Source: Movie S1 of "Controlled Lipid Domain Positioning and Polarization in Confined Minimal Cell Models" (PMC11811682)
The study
The authors make GUVs, cell-sized lipid bilayer spheres, from DPPC, DOPC and cholesterol, a mixture that can separate into liquid-ordered (Lo) and liquid-disordered (Ld) phases. They squeeze them into microfluidic channels and study how confinement relates to the arrangement of the phases. No living cells are present.

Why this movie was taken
It follows GUVs of one composition (DPPC/DOPC/cholesterol 45/25/30 mol %) in straight square channels (designed height and width 40 µm). GUVs were loaded at 50 °C, above the mixing temperature; flow was then stopped and the device left to cool to room temperature. Red is Rhodamine-DHPE, which accumulates in Ld; blue (cyan in the frames) is NBD-PE, which enters both phases and is used to show Lo. One field shows two rod-shaped confined GUVs, left and right; their middle parts touch the channel walls and their rounded ends are free. Fluorescence images every 20 s for 1 h; printed clock is h:min:s. Scale bar 50 µm.

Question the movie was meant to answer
How are the two lipid phases distributed over the membrane of a confined vesicle during cooling, and does this change over time?

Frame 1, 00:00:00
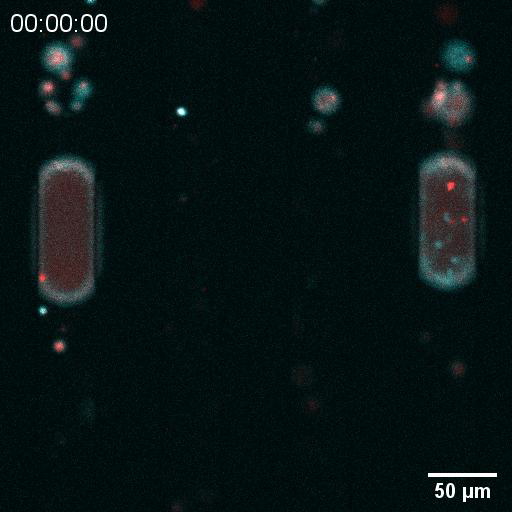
Each vesicle is a closed lipid bilayer of DPPC, DOPC and cholesterol, with no proteins or cytoskeleton to organise it. When hot, the three lipids mix as one fluid. On cooling, saturated DPPC packs with cholesterol into Lo domains, while unsaturated DOPC dominates the Ld phase. Line tension at the domain edges then favours merging into fewer, larger domains. The channel adds a geometrical difference, with flattened membrane along the walls and curved, free caps at the ends, so the experiment asks whether the phases settle in particular regions as the vesicles cool.

Both vesicles fill the roughly 40 µm channel width and are about 100 µm long, and both wall-facing membranes look mixed. Small spots dot the right vesicle, some richer in NBD-PE and some in Rhodamine-DHPE. The NBD-PE-bright ones also carry somewhat more Rhodamine than the membrane around them, whereas Lo domains should exclude it, so they are more likely small vesicles or lipid particles attached to or inside the GUV. In both vesicles Rhodamine-DHPE dominates the middle while the caps and edges carry more NBD-PE. That could be early sorting of Lo toward the ends, but edge-on membrane and focus differences between channels could contribute, so one frame cannot settle it. Several smaller vesicles nearby label unevenly, so individual vesicles probably differ in composition or have already begun to demix.

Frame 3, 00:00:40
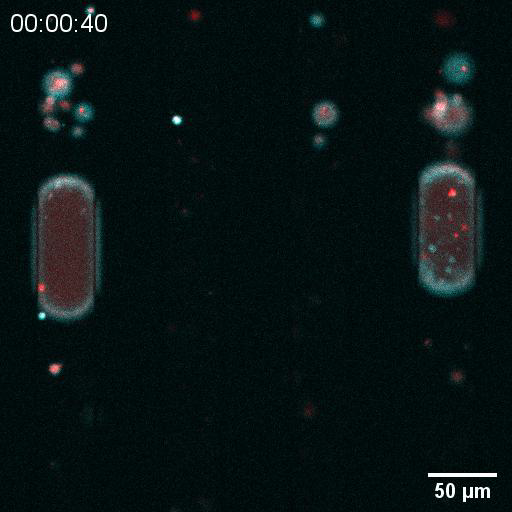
Both confined membranes still look mixed after 40 s of cooling. The left vesicle's wall-facing membrane is uniform, and so is the right one's between its small spots. Those spots change position relative to one another between images, and the NBD-PE-bright ones still carry at least as much Rhodamine-DHPE as their surroundings. They therefore behave like small vesicles or lipid particles moving inside or on the GUV, not like Lo domains, and none gives evidence of coarsening.

The left vesicle has only faint bright specks near its upper cap. They are already present at the start and carry both dyes, so they too are probably attached lipid.

Both vesicles slide along their channels in the same direction as the free vesicles, the left one by roughly 12 µm, so residual flow persists. The cap-to-middle difference persists, but it was there from the start, so it cannot be credited to sorting during this interval.

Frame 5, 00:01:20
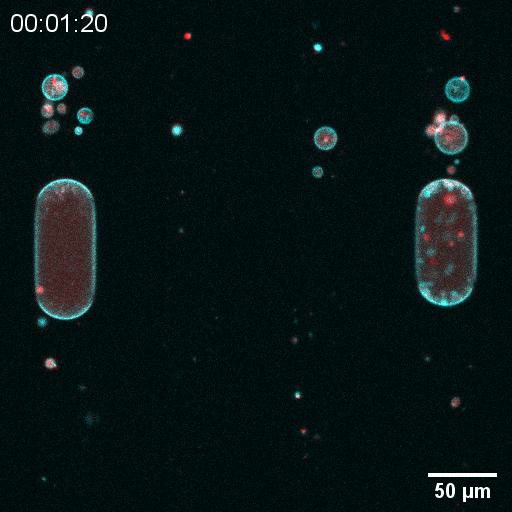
Neither confined membrane has visibly demixed by 01:20. The left vesicle's wall-facing membrane is uniform, and the right one's is uniform between its spots. Many NBD-PE-bright spots line the right vesicle's curved caps and give them a scalloped look. They are not depleted of Rhodamine-DHPE as Lo should be, and their sharpness and arrangement change with the focal plane, so they are probably small vesicles or lipid particles gathered inside or against the ends. Their apparent growth since 00:40 comes with a clear change of focus and does not show domain growth or merging.

The left vesicle has nearly stopped, with faint specks under its upper cap, whereas the right one slid roughly 10 µm with nearby vesicles. Flow in the two channels is therefore dying away at different times.

In sharper focus, NBD-PE outlines the sides as well as the caps, so the earlier cap-to-middle contrast was partly optical.

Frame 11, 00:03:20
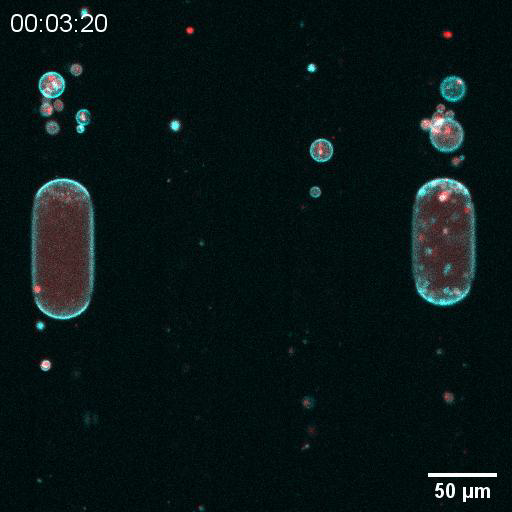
Both membranes remain mixed at 03:20. The left vesicle's wall-facing membrane keeps a uniform Rhodamine-DHPE signal, and the right one's is equally even between its spots, so neither has visibly crossed its mixing temperature.

The right vesicle has stopped sliding, yet its small spots keep changing place and brightness. At 02:00 a brief change of focus blurs the vesicle outline while several spots become sharp, so they lie at a different depth from the membrane rim in focus before. Together with their Rhodamine content, this fits small vesicles or lipid particles carried inside or against the GUV, moving by Brownian motion, better than Lo domains. The right upper cap also carries one larger body bright in both dyes, probably an attached or enclosed vesicle. No fusion or coarsening of membrane phases can be read from any of these.

The left vesicle is essentially unchanged, with faint specks below its upper cap that have been there since the start.

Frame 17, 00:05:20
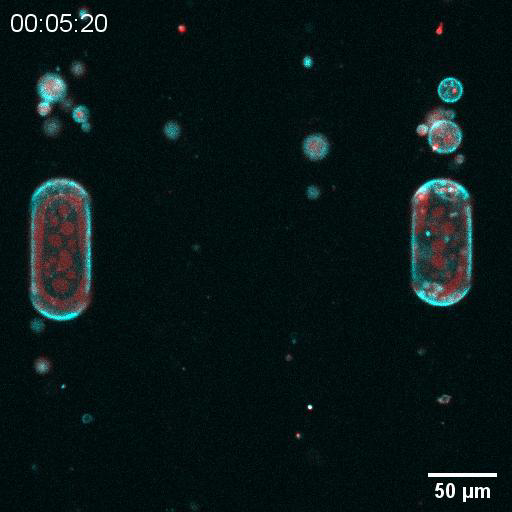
Both vesicles cross their mixing temperature almost together, and the uniform wall-facing membrane splits into two phases within about a minute. On the left vesicle, fine, nearly labyrinthine mottling appears at 04:00, before the focus shifts, so the demixing is real. By 04:20 there are many small Rhodamine-rich Ld domains, and by 05:20 fewer, rounder ones up to about 12 µm across, in a Rhodamine-poor Lo background. That is rapid coarsening by merging under line tension, with both phases fluid.

A continuous Ld band encircles this patterned area from 04:20, where flat membrane bends toward the channel corners and caps, while the caps beyond it are mostly Lo. Softer Ld might take up that curved border. It is also possible that Ld simply joined up there first, since the band is one connected domain.

The right vesicle demixes within about 20 s of the left, into similar but less regular Ld patches. Its small bright spots persist across both phases, which fits attached or enclosed lipid and not an early stage of this separation.

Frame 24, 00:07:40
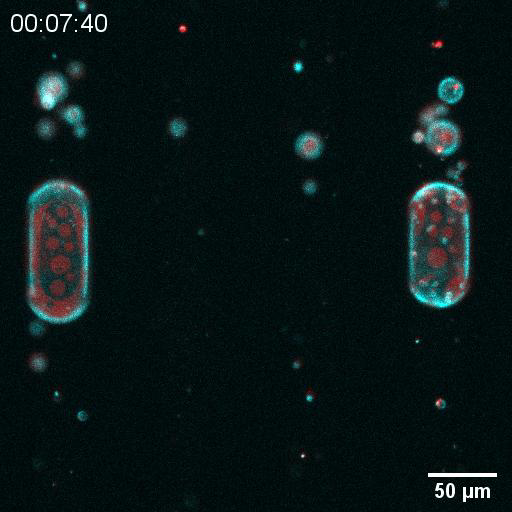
Line tension is now visibly coarsening the domains. On the right vesicle, two neighbouring mid-body Ld domains, each about 11 µm wide, touch by 06:00, form one elongated patch by 06:40 and are a single circle by 07:00. Its final width of about 15 µm matches their combined area. Such rapid rounding shows that both phases are fluid and that shortening the boundary drives the merger.

On the left vesicle, an irregular cluster rounds into a similarly large Ld domain, but most of its neighbours stay separate in the Lo background. Coarsening has therefore slowed since the first minute of demixing, probably because remaining domains must diffuse into contact; membrane-mediated repulsion could also delay them.

The left vesicle's Ld border still runs unbroken around the wall pattern. By about 06:00 it has joined the Ld membrane of the lower cap, so that end is now largely Ld. The upper cap stays mostly Lo, with one Ld patch near its tip that an Lo strip separates from the border. The two ends therefore differ because one has connected to the border and the other has not.

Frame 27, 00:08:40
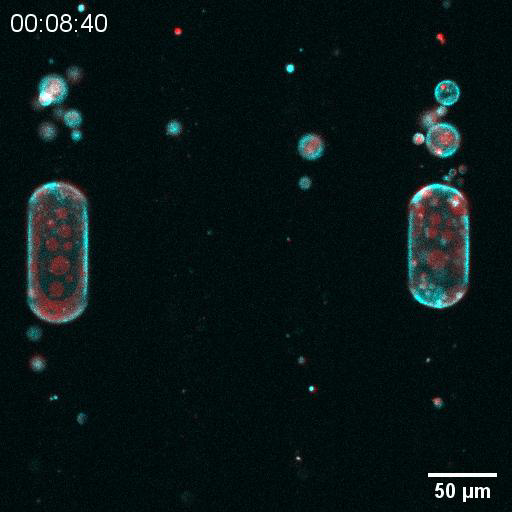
The left vesicle's Ld border breaks open near its upper cap, the first large rearrangement since demixing. At 07:40 the border still closes around the wall pattern; by 08:20 its upper crossing is gone, and by 08:40 two Ld arms remain along the sides, both joined to the Rhodamine-rich lower cap. A narrow ring around a large Lo area has a long boundary, so once it is cut, line tension should pull its arms back. In the upper cap, the Ld membrane now lies as two patches toward the shoulders with Lo between them. Focus sharpens early in the interval, but the opening continues after that, so it is probably real.

Inside the border, coarsening has nearly stalled. The same eight or so round Ld domains shift by only about 1–2 µm, and none fuses although several lie within a few micrometres of a neighbour. Diffusion of domains this large is slow, and a thin water film against the channel wall probably adds drag.

The right vesicle keeps its 15 µm merged Ld domain, with smaller ones still apart above it. Its caps stay mainly NBD-PE-rich, with Ld patches at the upper shoulders where cap meets wall.

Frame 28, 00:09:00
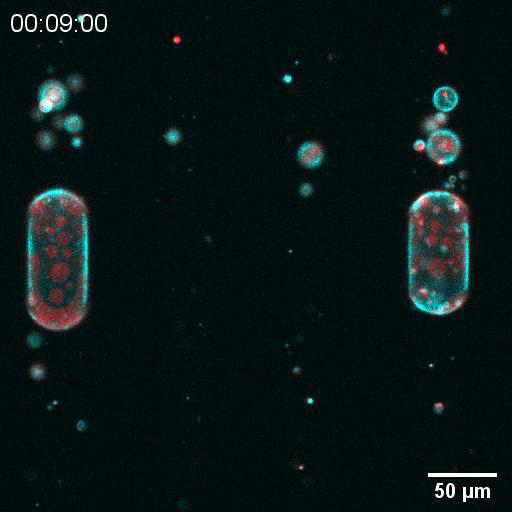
The left vesicle's Ld border retracts quickly while the domains on its wall stay put. In these 20 s the two side arms shorten by roughly 10 µm toward the Rhodamine-rich lower cap, and the two Ld patches on the upper shoulders become broader and clearer. A cut ribbon of fluid membrane pulled back by line tension would behave this way, gathering into the larger Ld area it is attached to. The eight or so round wall domains keep their places relative to one another to within about 1 µm, so round, isolated domains are trapped while the elongated one is not.

Both vesicles also shift about 5 µm along the channel axis, as do nearby free vesicles, so this could be weak residual flow or movement of the device. The border had already broken before this shift, and the wall domains are not visibly sheared by it, so flow is an unlikely cause.

The right vesicle's 15 µm Ld domain and the smaller ones above it travel with it, with no fusion. Its caps are still mainly NBD-PE-rich, with Ld at the shoulders. A Rhodamine-bright spot near its lower cap stands out more, but may be attached lipid coming into focus.

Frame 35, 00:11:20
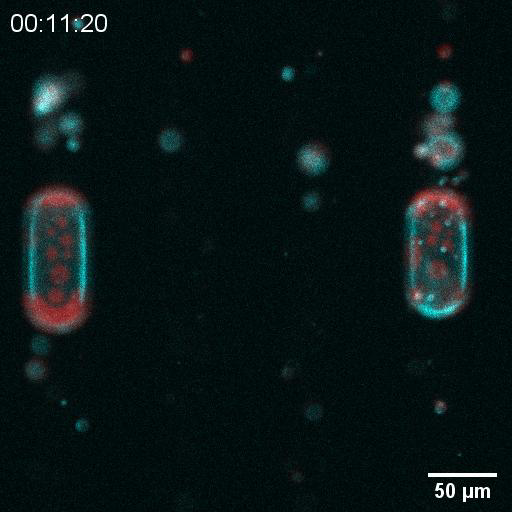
Ld membrane moves into the free, curved caps while Lo takes over most of the walls. On the left vesicle, the border arms finish draining into the lower cap by about 10:00, leaving it solidly Ld, and a small Ld domain about 5 µm wide beside that cap is absorbed by 09:40. At the other end, the Ld patch on one upper shoulder grows across the tip and spans the cap by 10:40, while the opposite shoulder patch slips down the side and stays there as a separate domain. The right vesicle's upper cap follows: two Ld patches join across its tip by about 11:20, but its lower tip stays NBD-PE-rich. Focus drifts late in the interval, but the spreading begins while the image is still sharp, so the redistribution is real.

Softer Ld would pay less bending energy in the caps. However, in the same study's recording of an Ld-rich vesicle in these channels, Lo takes the ends instead, so stiffness alone is a poor explanation. Line tension may be enough: a domain that fills a rounded end is bounded by a ring roughly a third shorter than a circle of equal area on a flat wall. That length is a geometric estimate.

The larger round wall domains keep their size and spacing, with no fusion among them.

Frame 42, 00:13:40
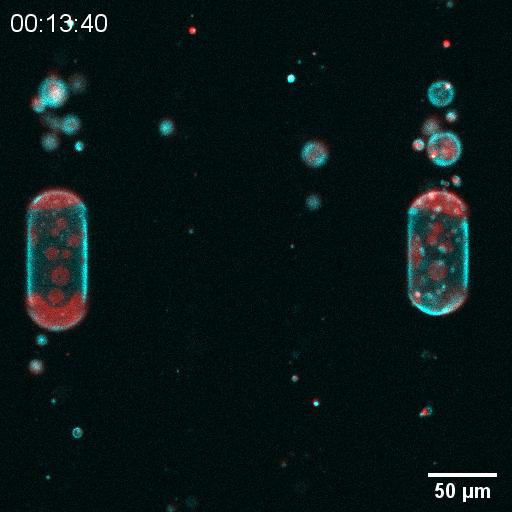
The Ld caps hold up as a real arrangement: Rhodamine-rich membrane fills both ends of the left vesicle and the upper end of the right one, while Lo holds most of the walls. Focus drifts until 13:20, but the caps stay Rhodamine-rich when it sharpens at 13:40, with a clear phase boundary near where cap meets wall, so a focus artefact is unlikely. A boundary there is short, and moving it along the rod would hardly change its length, so line tension probably no longer pushes the caps to shift. The right vesicle's lower tip remains NBD-PE-rich, so filling an end also depends on domain history or the local supply of Ld.

Wall domains remain trapped. The left vesicle keeps about seven, mostly in place, though one has moved roughly 5 µm sideways, so the membrane is still fluid. Its lowest domain sits in a notch of the lower Ld cap, separated by a thin Lo strip, and does not fuse. Closeness alone may therefore not be limiting; a short-range barrier, such as membrane-mediated repulsion, is plausible. The right vesicle's 15 µm domain also persists.

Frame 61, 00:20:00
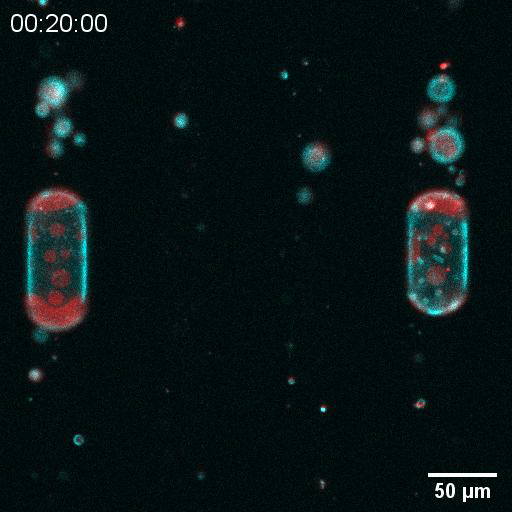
The two phases have settled into a long-lived arrangement, with Ld caps and Lo walls, and only slow coarsening remains over these six minutes. Both left caps and the right upper cap stay Rhodamine-rich, with boundaries near where cap meets wall, while the right vesicle's lower tip stays NBD-PE-rich throughout.

Wall domains are not completely trapped, as I suggested. On the left vesicle, two small neighbouring Ld domains near the upper cap are replaced by 14:00 by one round domain roughly 10 µm wide, which matches their combined area and so is most likely fusion. In the same 20 s, the domain that had been moving sideways crosses the channel corner. It leaves five on the visible face but remains visible edge-on on the adjacent side, so it has changed wall without joining a cap. The lowest domain still sits in its notch of the cap without clearly fusing, so a barrier to merging remains plausible.

The right vesicle's 15 µm domain, the cluster above it and an Ld strip along one side persist. Its upper cap loses most of its small NBD-PE-rich spots, leaving one brighter spot, perhaps attached lipid that has gathered.

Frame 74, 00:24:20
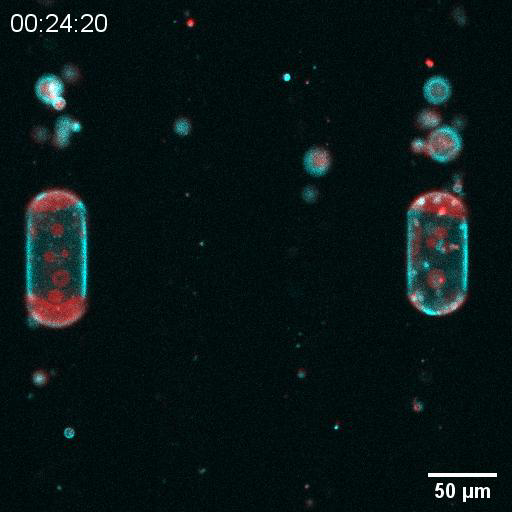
The phase pattern is nearly arrested over these four minutes, so the Ld-cap, Lo-wall arrangement is long-lived, though not shown to be the lowest-energy state. The left vesicle keeps its five wall Ld domains in almost the same places, including two unequal neighbours only a few micrometres apart. Neither fusion nor clear shrinkage of the smaller one is visible, so exchange of lipid between domains must be slow too. The lowest domain remains distinguishable in its notch of the lower cap, which supports a barrier to merging.

On the right vesicle, the 15 µm domain and the Rhodamine-rich upper cap persist, and the lower tip stays NBD-PE-rich. Its small bright spots change more than its phases: several return to the upper cap while fewer dot the middle. Their apparent loss from that cap, noted earlier, was therefore not lasting. They are probably mobile lipid particles or small vesicles attached to or inside the GUV rather than Lo domains, with focus affecting which are seen.

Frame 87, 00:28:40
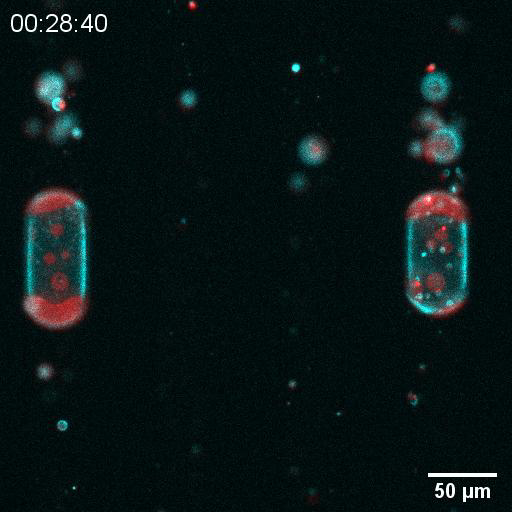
The slow stage of coarsening continues, with the Ld caps absorbing neighbouring Ld membrane. On the left vesicle, the Ld domain in the lower cap's notch is still a separate circle at 26:20, is only a bulge on the cap edge at 26:40 and is fully merged by 27:00, leaving four wall domains. The domain had faced that edge for about sixteen minutes, yet fused within tens of seconds once it joined, so the barrier I proposed only delays merging. The cap edge is briefly straight, then dips again by 28:40 opposite the next, larger domain. The dip may be the edge's preferred shape on this face or a sign of repulsion from that domain.

On the right vesicle, a narrow Ld strip along one side persists to 27:00 but is gone by 27:20, while the upper Ld cap reaches further down that side and its boundary becomes more level. The strip probably drained into the cap, shortening the total phase boundary. At the same moment a small Ld patch appears on the lower shoulder of that side, perhaps part of the same strip or Ld arriving from around the corner, and it comes to lie beside the large wall domain.

The large domain and the cluster above it barely move. The lower tip still carries NBD-PE-rich membrane beside a Rhodamine-rich arc, so Lo has not been displaced from that curved end.

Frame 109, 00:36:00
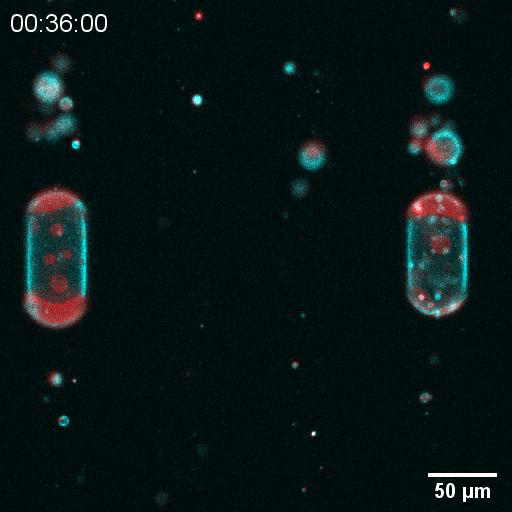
Coarsening restarts on the right vesicle through two separate mergers, so its wall pattern was slowed and not permanently trapped. The 15 µm Ld domain meets the Ld patch on the lower shoulder and by 30:00 the two are one domain about 20 µm across. This merged domain then slides onto the lower shoulder over the next few minutes, where it stays visible, increasingly edge-on, through 36:00. It therefore moves toward the curved end as a whole. Meanwhile the three small Ld domains above draw together: two have joined by 30:40, the third is touching at 31:00, and by 31:40 they form one round domain about 15 µm wide. That size matches their combined area, so this is fusion driven by line tension in a membrane that is still fluid.

The right vesicle's lower end now carries two Ld areas, the merged domain on one shoulder and a Rhodamine-rich arc on the other. A narrowing stretch of NBD-PE-rich membrane at the tip still keeps them apart, so there is not yet a full Ld cap.

The left vesicle keeps its four wall domains in place, and the dip in its lower cap edge persists. A general disturbance is therefore an unlikely cause of the right vesicle's rearrangement.

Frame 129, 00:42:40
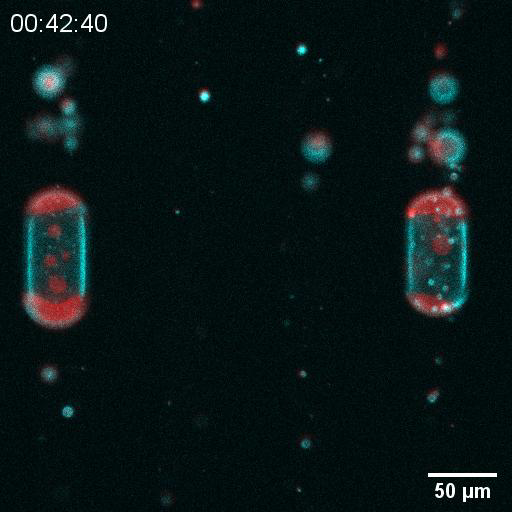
The right vesicle's lower end, the last exception, becomes an Ld cap, so both vesicles now share the arrangement of Ld ends and Lo walls. At 36:40 the merged Ld domain on one shoulder and the Ld arc on the other are still separated by Lo at the tip; at 37:00 they form one continuous Ld area with a fairly clear boundary to the wall. The switch takes at most 20 s, the sharpness of the image does not change across it, and the new cap persists to 42:40, so it is a real fusion and not a focus effect. Joining the two areas removes their facing edges, which is the saving line tension would favour. The wall domain that moved onto the shoulder is thus part of this cap's source. The long-lived Lo tip reflected the slow arrival of enough Ld membrane at that end.

One shoulder remains NBD-PE-rich, so the exchange is incomplete.

Elsewhere coarsening is nearly arrested: the left vesicle keeps its four wall domains, and the right its single merged one. Small bright spots keep moving over the right vesicle without disturbing these phases, which fits mobile attached or enclosed lipid particles.

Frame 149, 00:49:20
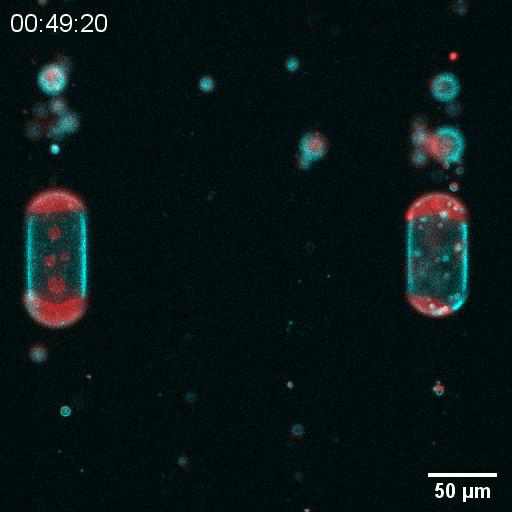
The right vesicle clears its last Ld domain from the visible wall, leaving mostly Lo there between Ld-rich ends. The roughly 14 µm domain stays near mid-wall until 45:00, then moves sideways. It is off-centre by 46:00, at the side edge by 48:20, and no longer distinct at 49:20. It keeps its size as it travels, which argues against gradual dissolution. It probably passed around the channel corner, where it may have joined Ld or moved to an unseen wall; fusion is not visible. The vesicle itself hardly shifts, so the domain moved within a fluid membrane. A bright particle at its edge travels with it, probably attached to it.

The left vesicle keeps its four wall domains almost in place, so neither cooling nor confinement fixes how fast a wall clears; chance encounters with a corner or cap probably matter.

The right vesicle's lower end stays largely Ld, supporting real redistribution there, but one shoulder is still NBD-PE-rich.

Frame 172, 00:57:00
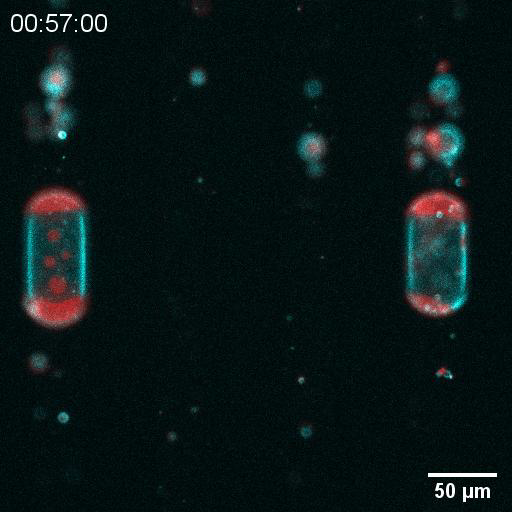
Both vesicles hold the Ld-cap, Lo-wall arrangement with almost no further coarsening. The left vesicle's four Ld wall domains stay separate, shifting by no more than about 2 µm, and none shrinks visibly, including the smallest beside its larger neighbour. Lipid exchange between domains through the Lo phase must therefore be very slow, leaving collisions as the main route to coarsening.

The right vesicle's visible wall stays free of any large Ld domain. A Rhodamine-rich stretch, roughly 10–15 µm long, now interrupts the NBD-PE line along the side where its last domain disappeared. This is probably that domain seen edge-on, so it may have moved onto the adjacent side wall without joining a cap. The wall I described as cleared may thus only have passed its Ld to a neighbouring face.

The lower shoulder remains NBD-PE-rich, so Lo still occupies part of that curved end. Fewer bright particles show on the right vesicle, but they may simply have left the focal plane.

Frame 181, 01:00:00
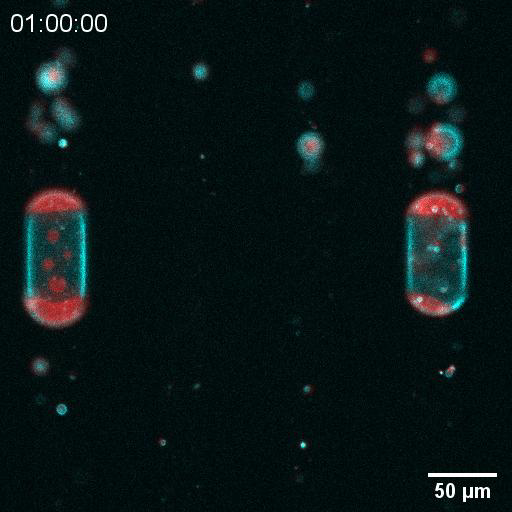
The hour ends with the Ld-cap, Lo-wall arrangement essentially arrested, and neither vesicle visibly coarsens over these three minutes. The left vesicle's four Ld domains shift by only about 1–2 µm, with no fusion or clear shrinkage. This small wandering fits slow diffusion in a membrane that is still fluid but where encounters are rare.

On the right vesicle, the Rhodamine-rich interruption in the NBD-PE side line persists, which supports an Ld domain lodged on the adjacent wall rather than absorbed by a cap. Its lower shoulder also stays NBD-PE-rich. Small bright particles reappear over its mid-body from about 58:00, so their earlier scarcity was probably a matter of focus or movement, not loss.

Both vesicles thus reached mostly Ld ends and Lo walls by different routes. Softer Ld favouring the curved caps cannot be the whole cause, because in the same study's Ld-rich vesicle the stiffer Lo phase ends up in both caps while round Lo domains stay trapped on the wall. The ends may instead collect whichever phase is scarcer, since a ring around the rod is a short boundary. The trapped domains and leftover Lo show that full equilibrium has not been demonstrated.

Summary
These protein-free vesicles organise themselves mainly through lipid packing and line tension, within the shape set by the channel. Until 03:40 both wall-facing membranes look mixed; the right vesicle's small spots are probably attached or enclosed lipid. Between about 04:00 and 05:20 both membranes demix into round Ld domains in an Lo background, and on the left an Ld band encircles the wall pattern. Early fusion is fast: on the right vesicle, two Ld domains become one circle by 07:00, showing that both phases are fluid. From about 08:20 the left band breaks and retracts, its Ld draining into the lower cap, while Ld patches spread over the upper caps; by 11:20 three of the four caps are largely Ld. Coarsening then becomes slow and intermittent. One left domain joins the lower cap at 26:20–27:00, and two right-hand mergers occur between 30:00 and 31:40. The right lower cap becomes largely Ld abruptly, between 36:40 and 37:00, and that vesicle's last large domain leaves the visible wall by 49:20, probably for the adjacent one. At 01:00:00 four Ld domains remain on the left wall, and one right shoulder is still Lo.

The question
The phases move from scattered domains and a side band (05:20) to mostly Ld caps and Lo walls (13:40), an arrangement that lasts to 01:00:00. The distribution therefore does change over time, quickly at first and then slowly, with the right lower end lagging (compare 13:40, 36:00 and 37:00). The movie answers this clearly for the visible membrane, but only partly for the whole surface, because focus drifts and the other walls are barely seen. It does not establish the cause. Lo is known to be about three times stiffer than Ld in a related mixture (PMC4472082), which would favour Ld at curved ends. However, the same study's Ld-rich vesicle in these channels ends with Lo in both caps. So curvature preference alone does not explain the ends; they may collect the scarcer phase because a ring around the rod is a short boundary. Two such rings could also persist, since sliding them along the rod gains little. Only two vesicles are followed.

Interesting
1. The left vesicle's lowest Ld domain sits in a notch of the Ld cap from about 10:00 until 26:20, then fuses within about 40 s. A short-range barrier, perhaps membrane-mediated repulsion, could delay merging. I am fairly sure of the delay, but not of the cause. Faster 3D imaging at different membrane tensions could test this.

2. The right lower end stays Lo-rich at its tip for about half an hour, then switches to mostly Ld within 20 s, when a wall domain that had merged with a shoulder patch joins the Ld already on the other side. This suggests that chance encounters between domains set the timing. I am fairly sure of the switch and moderately sure of this source. Repeated heating and cooling of the same vesicle would show whether the same end always lags.

3. The largest free vesicle above the right one has several Ld patches at about 14:00, but Ld gathered on one side at 36:00 and 01:00:00, while the left confined wall keeps separate domains. Wall drag may slow coarsening, but size and focus differ, so my confidence is low. Comparing domain diffusion in size-matched free and confined vesicles would test it.

